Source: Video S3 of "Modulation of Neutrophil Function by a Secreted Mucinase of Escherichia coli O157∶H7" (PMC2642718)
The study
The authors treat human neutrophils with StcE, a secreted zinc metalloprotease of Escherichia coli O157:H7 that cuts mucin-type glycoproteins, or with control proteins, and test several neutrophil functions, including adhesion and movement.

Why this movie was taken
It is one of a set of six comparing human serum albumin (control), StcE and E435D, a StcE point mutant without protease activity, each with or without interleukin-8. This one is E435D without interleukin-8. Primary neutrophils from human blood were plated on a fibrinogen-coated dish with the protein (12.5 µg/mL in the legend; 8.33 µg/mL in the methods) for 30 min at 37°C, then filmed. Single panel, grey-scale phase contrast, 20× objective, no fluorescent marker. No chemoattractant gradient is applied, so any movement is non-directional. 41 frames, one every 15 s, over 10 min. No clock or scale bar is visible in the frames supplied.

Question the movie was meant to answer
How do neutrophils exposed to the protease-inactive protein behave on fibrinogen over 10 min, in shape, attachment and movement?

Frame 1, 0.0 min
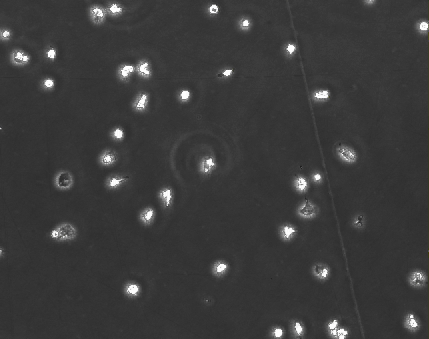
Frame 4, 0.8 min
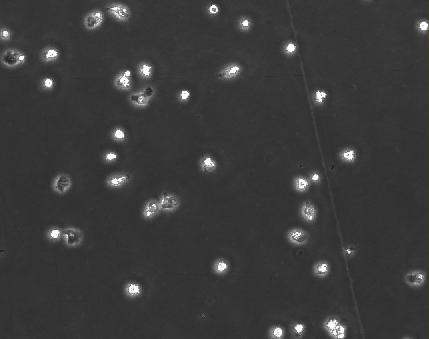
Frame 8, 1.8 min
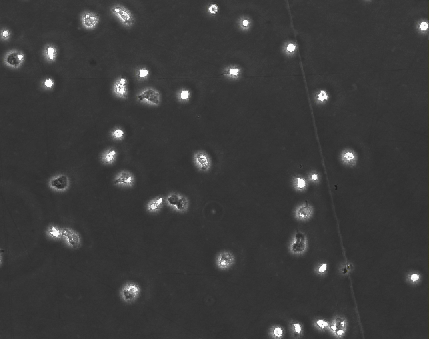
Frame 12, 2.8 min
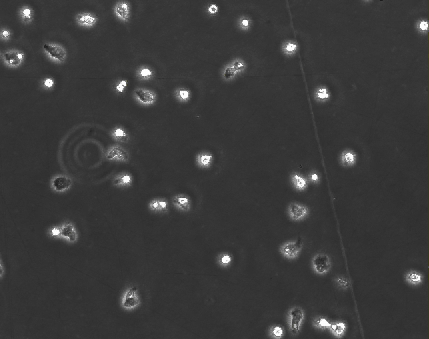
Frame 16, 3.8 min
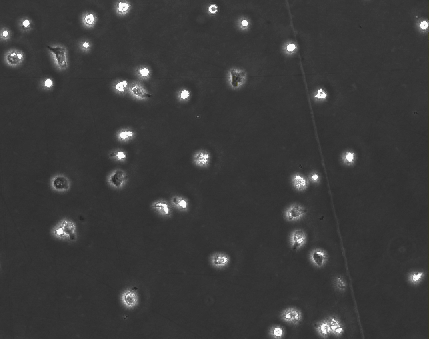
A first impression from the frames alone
The inactive protease matches StcE in retaining cells, pointing to a non-proteolytic effect or to a contaminant. Seen: most followed cells end near where they began despite active remodelling. The notes' companion measurements give similar 2 min displacement for E435D and StcE, and much more in albumin, where parallel paths suggest drift. Inference: binding to surface mucins could promote retention without cutting. The notes do not raise a simpler alternative: trace endotoxin in recombinant proteins, if present, would prime neutrophils and raise integrin adhesion with both proteins but not necessarily with albumin. Flow differences remain a strong confounder.

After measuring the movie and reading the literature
Inactive enzyme still pins neutrophils; paper reports it
White blood cells treated with an E. coli mucin-binding enzyme that can no longer cut stay almost in place, much as with the active enzyme and unlike with albumin, and the source paper already reports this, explains it by binding, and gives controls against bacterial contamination.

What cannot be tested here comes first. No companion movie has heat-inactivated or further endotoxin-depleted E435D, matched flow, a mucin-binding mutant or Mac-1 blockade. The movies show how far cells move, not why, and there is one field per condition.

A neutrophil on fibrinogen must grip to move and let go at the rear to advance. The first reader saw that cells given protease-dead E435D stay put as with active StcE, and asked whether binding or a contaminant such as endotoxin was responsible.

The retention is real. The dish is stationary. Of cells followed for about 8 min or more, 30 of 36 with E435D and 29 of 35 with StcE end within one cell diameter of their start, against 2 of 13 with albumin. Spread E435D cells still reshape. With IL-8 retention is weaker: 17 of 25, 9 of 17 and 2 of 15.

The suspicion about flow is half right. Of 47 albumin tracks, 22 are straight and aligned, which inflates the raw contrast. Among spread cells outside that drift, 18 of 20 with albumin travel more than 4 px/min net, against 0 of 30 with E435D and 1 of 34 with StcE; the albumin-E435D gap holds under 15 analysis settings. So both weak attachment and crawling differ between these fields.

E435D and StcE are similar, not identical. StcE paths are slightly longer (p=0.036) and one tracking method finds 8 of 41 mobile StcE cells. The paper finds elongation without IL-8 only for StcE and oxidative burst only with StcE.

The paper already plots these tracks (Figure 6), shows equal adhesion (Figure 3C) and equal loss of transmigration (Figure 5), and calls the effect cleavage-independent. E435D binds neutrophils, leaves CD43 uncut, gathers it at the rear and masks it only partly, about a third at 12.5 ug/mL. CD45 is bound too, so CD43 as sole target is unproven.

Endotoxin was anticipated: removed, tested at routinely <1 EU/mL, and controlled with heated StcE, which changes neither adhesion nor transmigration. LPS survives that heating (established knowledge). A heat-labile contaminant, or endotoxin particular to E435D batches, is not strictly excluded.

Verdict: observation confirmed; binding supported by the paper's assays, contaminant unlikely; already in the source paper. Only a methods note on the albumin drift is new.

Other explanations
1. Trace endotoxin. The direct test (E435D with endotoxin added or further removed) cannot be run here. For: LPS primes neutrophils (established knowledge); "<1 EU/mL" is not zero. Against: endotoxin was removed and tested; StcE heated 10 min at 65 C is inactive, though LPS survives that (established knowledge). Limit: heated E435D was not shown, and no heated control was filmed. About 7%.
2. Heat-labile co-purified contaminant. Heating does not exclude it; no test seen. About 6%.
3. Flow differences. For: aligned HSA drift in 22 of 47 tracks. Against: spread HSA cells not following the drift still travel about 5 times further net than spread E435D cells, and floating cells pass through the E435D field too. Flow was not matched or measured reliably. About 7% as main cause; it does inflate the raw HSA figure.
4. Bridging cell to fibrinogen. S2: curves with StcE lie near the zero-StcE curve without dose order, some higher at low fibrinogen, background high. Tested with StcE, not E435D. Low.
5. Inert cells. Spread cells remodel, but compact E435D cells (15 of 45) barely move, 0.3 px/min net, and some may be inert. Not the explanation for the spread cells.

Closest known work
PMC2642718 (opened; source): same finding, same movies, same binding explanation, with endotoxin and heat-stable-contaminant controls. Left as new: only the split of albumin tracks into drift and crawling.
PMC9209528 (opened): inactive StcE E447D keeps mucin-domain binding; supports the premise, no neutrophil motion.
PMC3952745 (opening of abstract only): endotoxin priming of neutrophils with CD11b and TLR4; basis of the rival, no StcE.
CD43 cross-linking raising adhesion is cited by the source; original not opened.

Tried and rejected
Stage drift: rejected. Drift as sole cause: rejected by spread-only comparison, stable over 15 settings. Against the flow account too: a fitted linear flow did not lower HSA displacement (leave-one-out residual 23.5 vs 21.8 px), neighbour alignment was weak (cos 0.16 near, 0.08 far) and median subtraction left 19.5 px; loose and crawling cells are mixed, so a common flow fits badly. Free-particle flow measurement was dominated by fixed spots and cell edges; not used. Newly appearing tracks included splits of touching cells, so no landing rate is claimed. Drift-like count depends on linking: 11 of 35 to 26 of 47. Four literature searches found no closer paper.

